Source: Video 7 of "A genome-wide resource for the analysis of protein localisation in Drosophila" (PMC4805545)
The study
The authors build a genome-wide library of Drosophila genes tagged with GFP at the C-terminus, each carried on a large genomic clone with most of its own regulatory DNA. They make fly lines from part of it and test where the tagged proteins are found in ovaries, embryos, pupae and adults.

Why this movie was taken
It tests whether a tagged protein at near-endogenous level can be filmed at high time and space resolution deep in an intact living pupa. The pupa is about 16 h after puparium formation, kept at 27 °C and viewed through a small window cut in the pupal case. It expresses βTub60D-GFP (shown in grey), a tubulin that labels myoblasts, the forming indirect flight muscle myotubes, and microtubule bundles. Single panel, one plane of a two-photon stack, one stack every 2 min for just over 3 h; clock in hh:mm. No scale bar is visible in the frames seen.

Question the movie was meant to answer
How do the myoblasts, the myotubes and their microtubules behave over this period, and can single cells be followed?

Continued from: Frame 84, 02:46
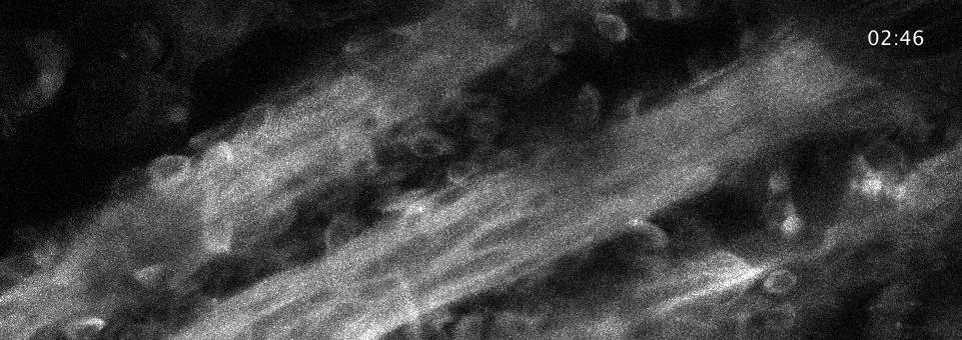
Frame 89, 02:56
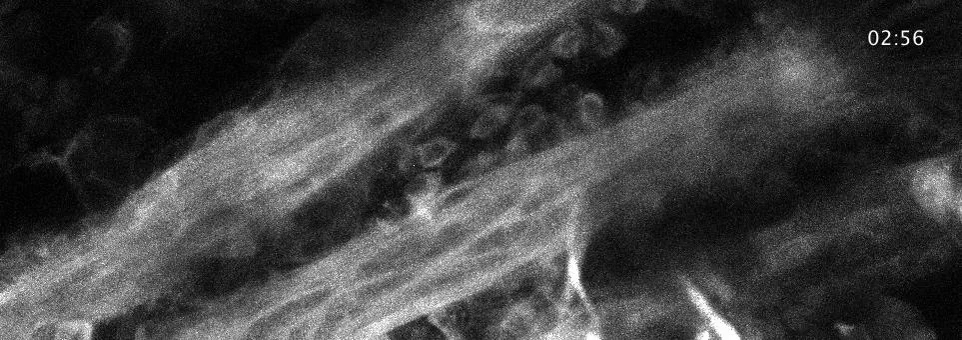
The plane is probably now cutting the myotubes at a slightly different level, showing separate myoblasts in the cleft beside intact microtubule arrays. From 02:50 the upper myotube's streaks sharpen around narrow dark slits, like those in its central neighbour. The slits persist without visibly widening, favouring nuclei or other tubulin-poor cytoplasm over active splitting.

In the cleft, dark-centred, rimmed myoblasts resolve into a loose row by 02:54. Focus probably explains most of this, since ten minutes is short for such recruitment. A low patch on the central myotube becomes a tubulin-rich peak touching a ringed cell, perhaps an attached myoblast reaching toward a neighbour. The hooked rim on the opposite margin closes into a ring by 02:50, so it was the edge of a cell, then fades. The long cell over the upper myotube leaves only a small ring by 02:50, lost by 02:56; fusion is not shown.

Very bright strands enter between the central and lower myotubes. One is forked and reaches the central myotube by 02:56, two minutes after only a faint streak was there, while the myotubes themselves hold still. That is too quick for a fixed tracheal branch, so these are probably mobile cells, perhaps blood cells, or debris.

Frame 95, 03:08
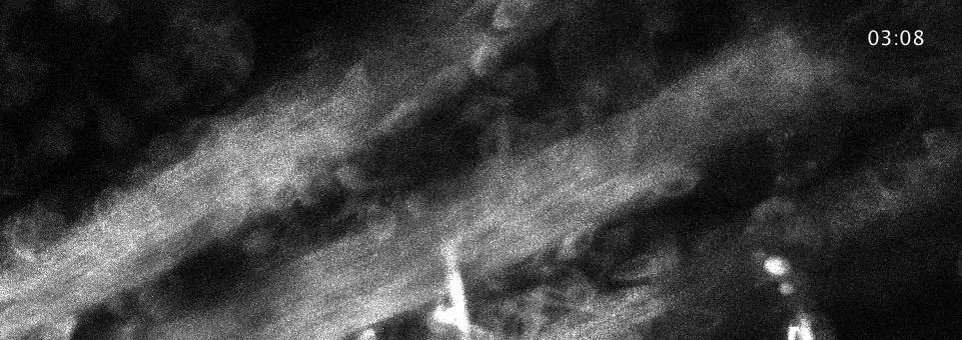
The myotubes end this stretch with their lengthwise microtubule arrays intact, while attached myoblasts still change shape without visibly fusing. The dark slits in the central myotube stay sharp to about 03:02 without widening, then give way to more continuous streaks, favouring tubulin-poor pockets at one depth over splitting.

On the upper myotube's cleft side, a round, rimmed myoblast appears at 02:58, turns compact by 03:04, then fades almost where it began. On the outer margin, a tubulin-rich patch brightens from 03:00 and by 03:06 a rimmed teardrop occupies about the same place; the patch may have been that cell's cortex cut at a graze. The cleft myoblasts fade from 03:02, probably with depth, though the peak on the central myotube lasts to 03:06.

The very bright strands keep changing place, length and direction from frame to frame, one becoming a thick spindle by 03:06, which fits mobile blood cells or debris.

Over three hours, single myoblasts can be followed for minutes, occasionally for about three quarters of an hour, but this plane never establishes fusion.

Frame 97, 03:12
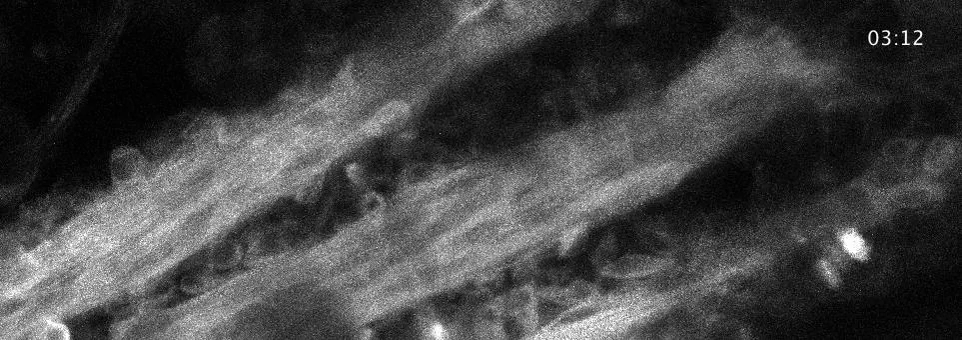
The myotubes keep their lengthwise microtubule arrays, and attached myoblasts still stand out as separate cells. Narrow dark slits between tubulin streaks return in the upper and central myotubes at 03:10, only minutes after they had blurred away. That supports tubulin-poor pockets brought back into the plane, rather than splits that had closed.

In the cleft, a blurred knob near the upper myotube sharpens in place by 03:10. By 03:12 it has a narrow stalk leading toward a small, dark-centred ring seated on the central myotube. This may be one myoblast bridging the gap or two in contact; better focus probably explains part of the change. On the upper myotube's outer margin, a rimmed cell seen at 03:10 remains as a dome at 03:12, still distinct, so fusion is not shown. A lens-shaped cell also resolves beside the lower myotube.

The very bright strand shortens and disappears by 03:12, as a mobile object would. The dim patch reappearing in the central myotube is again probably shadow.

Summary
Flight muscles grow as mononucleate myoblasts adhere to and fuse with multinucleate myotubes. From other work, the dorsal longitudinal set forms on three larval templates that take in myoblasts at 12–20 h after pupal formation and split into six, and splitting fails without fusion (PMC8834112). Here βTub60D-GFP outlines both partners. At 00:00 one broad band with bright margins has a hazy, myoblast-filled middle. It broadens from 00:24 to 00:38, and from 00:40 to 01:38 tubulin in its middle falls steadily from about two thirds to about a quarter to a third of the flanking level. Two myotubes with a dark cleft remain to 03:12, probably a template splitting. Myoblasts line the cleft and contact the new edges end-on: one stands on a tubulin-rich foot at 00:46–00:52, and another becomes a column by 01:28. Attached cells round up, flatten, stretch and probably pivot; one tilts from about 15° to 40° off the central myotube's axis between 02:26 and 02:30. Candidate mergers, such as the dome at 01:42–01:46, remain ambiguous. Lengthwise tubulin streaks are clear by 02:10 and strongest around 02:34; narrow dark slits recur from 02:44 to 03:12. The whole scene jumps at 00:40, 01:40 and 02:40, probably shifts in plane, so changes across those moments are not cell behaviour.

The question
The movie answers it partly. Single cells can be followed for minutes, and one at the central myotube's far end for about 44 minutes (01:30–02:14) before it blurs; the ring seen there afterwards is a neighbour. The myoblasts are dynamic: they probe, attach and repeatedly change shape (00:40–00:52, 01:06–01:38, 02:26–02:38). The myotubes separate slowly and keep parallel microtubule arrays, best seen at 02:10, 02:34 and 02:46. Individual microtubules, their polarity and their turnover are not resolved. Fusion is not established, because both partners carry the label and a cell that disappears may have left the plane. In the study's two-colour movie a fusing myoblast fills with myotube label within one 2 min interval and still looks like a rounded, dark-centred bulge at first, so a rim alone cannot exclude a cell that has just fused. Sharp myoblast rims and microtubule bundles do show that this tagged tubulin can be imaged deep in a living pupa.

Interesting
First, the band becomes two myotubes within about an hour. I read this as template splitting with fairly good confidence: the cleft darkens gradually between scene jumps, and a companion z-projection, less sensitive to depth, shows a similar template opening at about 16–18 h. Slow depth drift could still exaggerate it. Full z-stacks with a myotube membrane marker would give the true rate, and blocking fusion would test whether myoblasts drive the cleft open.

Second, some myoblasts stay attached for tens of minutes without visibly merging, while changing shape reversibly. From other work, flattening against the muscle is part of the path to fusion (PMC8834112), so adhesion may precede a slow or selective commitment. I am moderately sure of the shape changes, but unsure of the delay. Sparse photoconversion of myoblast cytoplasm, with an actin-focus marker, would time contact and content mixing.

Third, narrow dark slits separate lengthwise tubulin bundles (02:46, 03:10–03:12). They may be rows of nuclei held between microtubules, or early clefts; I favour tubulin-poor pockets, with modest confidence, because they do not widen and they return after blurring. Nuclear and membrane markers would separate these readings, and local microtubule disruption would test nuclear positioning.

